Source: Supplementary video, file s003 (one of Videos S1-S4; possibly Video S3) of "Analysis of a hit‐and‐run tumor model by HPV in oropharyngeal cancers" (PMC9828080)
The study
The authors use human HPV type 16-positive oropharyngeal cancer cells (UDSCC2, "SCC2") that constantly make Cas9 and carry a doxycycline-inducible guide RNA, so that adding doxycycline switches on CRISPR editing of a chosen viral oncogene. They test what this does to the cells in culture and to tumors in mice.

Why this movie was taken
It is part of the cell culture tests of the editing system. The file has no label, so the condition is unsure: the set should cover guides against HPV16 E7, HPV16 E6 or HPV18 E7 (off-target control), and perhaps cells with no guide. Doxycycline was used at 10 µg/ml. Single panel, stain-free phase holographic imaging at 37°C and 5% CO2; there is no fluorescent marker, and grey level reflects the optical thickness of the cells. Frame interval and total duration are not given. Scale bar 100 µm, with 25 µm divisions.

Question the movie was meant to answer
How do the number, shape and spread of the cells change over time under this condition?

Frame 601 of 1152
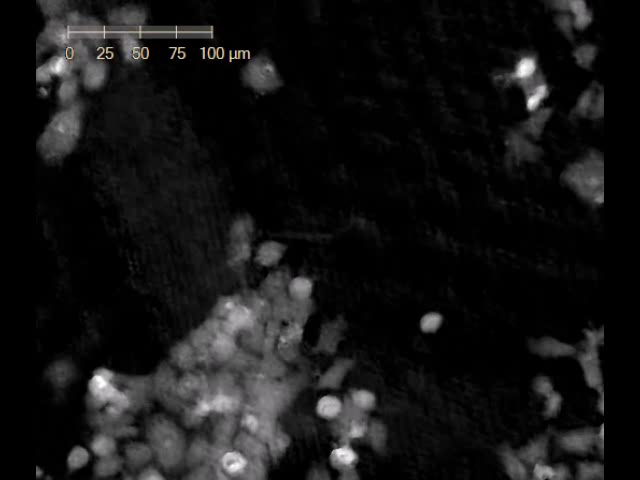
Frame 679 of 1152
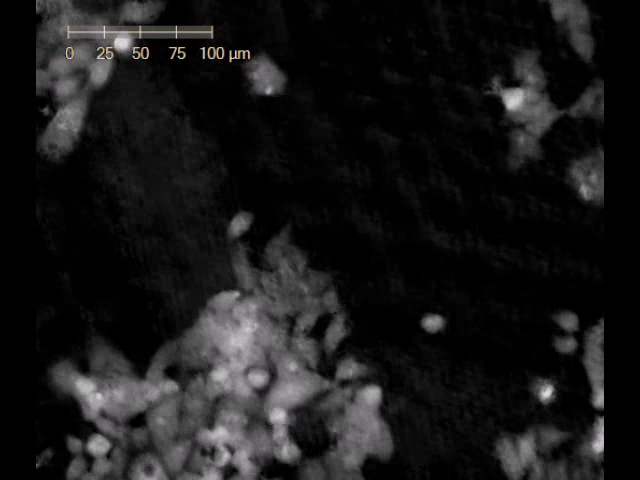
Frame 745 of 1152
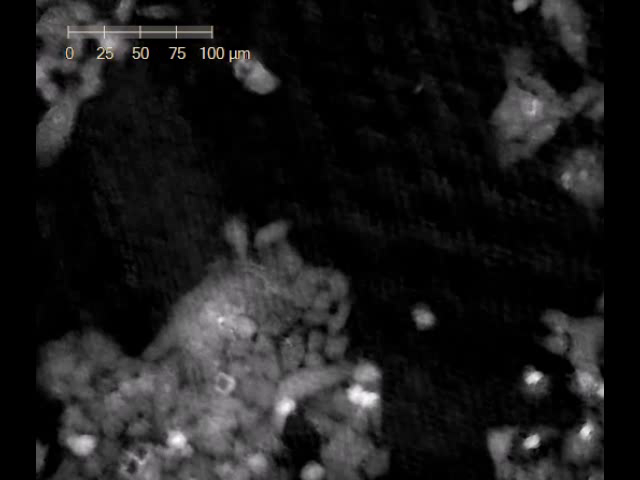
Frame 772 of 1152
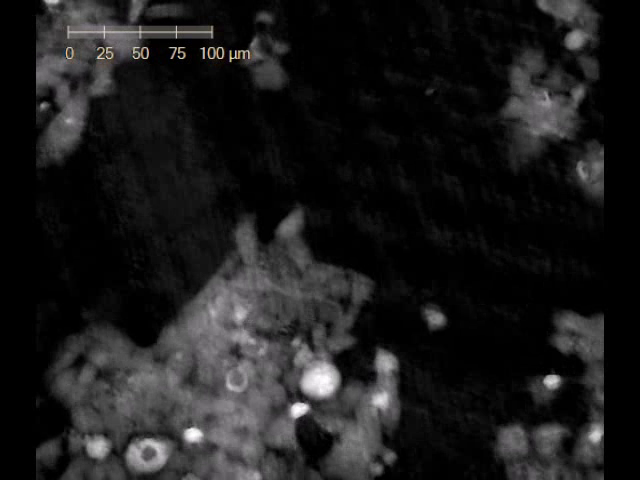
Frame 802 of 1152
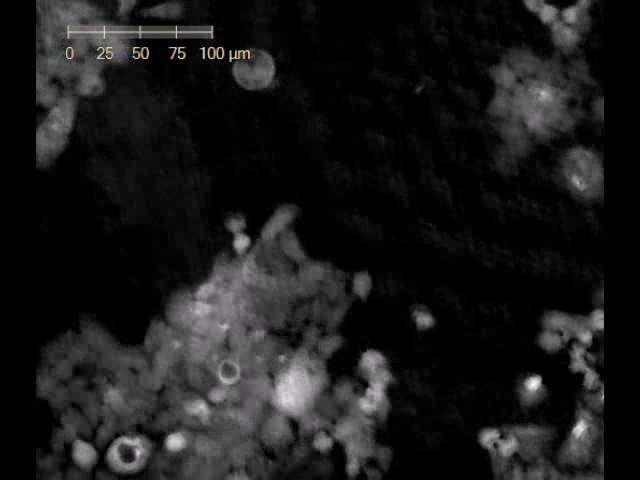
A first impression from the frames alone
An unusually large cell rounds three times without visible daughters, and each sphere is as large as or larger than the last. Seen: thick spheres of about 24, 25 and 30 µm form around frames 533, 771 and 1089. The second and third break into several lobes (783, 1107-1109), and all three settle into one broad mass with no separated daughters. The first two lie in the same place and are probably one cell; the link to the third is a guess. Inference: repeated mitotic entry without cytokinesis would raise ploidy each time, and multipolar cleavage that collapses would give the lobed stage. From other work, E7 can cause centrosome and mitotic errors, and loss of p53 lets tetraploid cells keep cycling, so such a cell needs no editing effect. A Cas9-related cause is also possible. Daughters that overlap and rejoin the sheet would look alike.

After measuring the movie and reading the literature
Giant tumor cell rounds repeatedly without clearly dividing
In a four-day film of virus-positive throat cancer cells, an oversized cell balls up twice, the second time splitting into about four lobes that mostly melt back together, and a still larger cell nearby does something similar a day later, but the film cannot prove that no daughters formed or that it is one cell throughout.

The decisive tests are missing: this film has no nuclear or membrane marker, the phase values clip, and the condition is unlabelled. After 2 of 3 events a possible separate daughter body is seen. The claim is therefore narrow.

Three oversized spheres are real. They measure about 24, 25.5 and 29.4 µm, against a median of 11.7 µm for 539 detections of other bright round objects. At 96 h for 1152 frames, a frame is about 5 min.

The events differ. The first is a slow rounding with a bright phase of about 3.5 h and brief lobes, then spreading without clear cleavage. In the second, a long flat cell becomes a sphere within about 20 min, holds for about an hour and shows four lobes around a dark centre at frame 783; a fifth bright body was already there. Most lobes draw together and flatten, although one looks separate at 791-795. The third rounds for about 1.5 h and breaks into irregular lobes; a dark cleft sets off one mass at 1111-1115 before all merge in view.

The first sphere can be followed to the second. The second to third link is only plausible, since outlines are lost near 903-949. Other large-object detections in the movie were not all inspected, so a different giant is quite possible.

A normal-sized neighbour is a useful control: rounded at 751-759, two daughters at 763, hard to outline by 769. Separation can be seen, but daughters soon vanish in this sheet. Patch mass does not halve, but that cannot exclude daughters staying in place, and sphere volume does not double between events.

For the second event, failed or incomplete cytokinesis after a multipolar cleavage is the best reading (about 0.55). Three failures by one cell is about 0.2. Mitosis itself, ploidy, poles and any E7, E6 or Cas9 cause are untested.

No clear copy was found in 0 of 3 other movies on the frames viewed, so absence is not established. The source text, Figure 1, Figure S1 and legends use the videos for killing and growth only. Successive abnormal mitoses through slippage, cytokinesis failure and fusion are known, also without treatment (PMC6721694), as are marked giant-cell endomitoses (PMC9957731) and multipolar mitoses in head and neck tumor lines (PMC2376110). What remains is one example in an HPV16-positive line: a new case of a known kind.

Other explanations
For event 2, alternatives to failed or incomplete cytokinesis:
1. True multipolar division with daughters that overlap and flatten into the sheet, about 0.3. For: ordinary daughters blur within about 20-30 min; a lobe looks separate f791-795. Against: most lobes draw together into one thick mass.
2. Fusion or rejoining of incompletely cut sisters, about 0.1. For: merging lobed groups in s001. Against: without a membrane marker it cannot be told from regression.
3. Apoptotic blebbing, entosis or artefact, together about 0.05. Against: the mass re-spreads; changes are local; no duplicate frames. An inner or overlying round body is seen in the third giant at f1075-1091, so engulfed material is an open possibility there.
For the three-event claim, a separate question: event 3 is a different giant cell, about 0.5. For: outlines lost f903-949, 25 h of sheet movement, and other large-object detections in this movie (f249-257, f623-633, f929-943) that I did not inspect, so rarity of giants is not shown. Against: a smooth large area is seen between the events.

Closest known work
Nearest: PMC6721694 (opened in passages). Long-term live imaging of MGC-803 and MCF-7 cells; slippage, cytokinesis failure and fusion make polyploid cells whose next division is often multipolar; it also occurs without heat (spontaneous multipolar division 0.59% and 1.37%). Differs: cell lines, heat stress.
PMC9957731 (opened in passages): polyploid giant ovarian cancer cells with nuclear and spindle markers; mitosis without cytokinesis, multipolar endomitosis, nuclear fusion. Differs: organoids, ovarian.
PMC2376110 (opened in passages): tri- to hexapolar mitoses at 4-8% in four of eight head and neck tumor lines; failed cytokinesis proposed. Differs: fixed cells.
PMC4891019 (not opened; abstract): cytokinesis regression after chrysotile.
Left as new: only one unlabelled example in an HPV16-positive oropharyngeal line, seen without stain. One HPV-specific search found no match, which does not show absence.

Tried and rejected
Mass halving as a division test: not decisive, because daughters stay inside the disc, neighbours drift in and peaks clip. Steady doubling of size: not found. Large-sphere detection in all movies: it recovers the three events (f467-563, f769-815, f1089-1107; f1119-1123 is the aftermath of the third) but also picks up clusters; three further tracks in the main movie and most in s001 were not individually checked, so no rate is given. s001 and s006 candidates viewed: no clear match. Assigning a guide to this file: growth argues against E7 editing, but files are unlabelled. Two script calls gave no result.

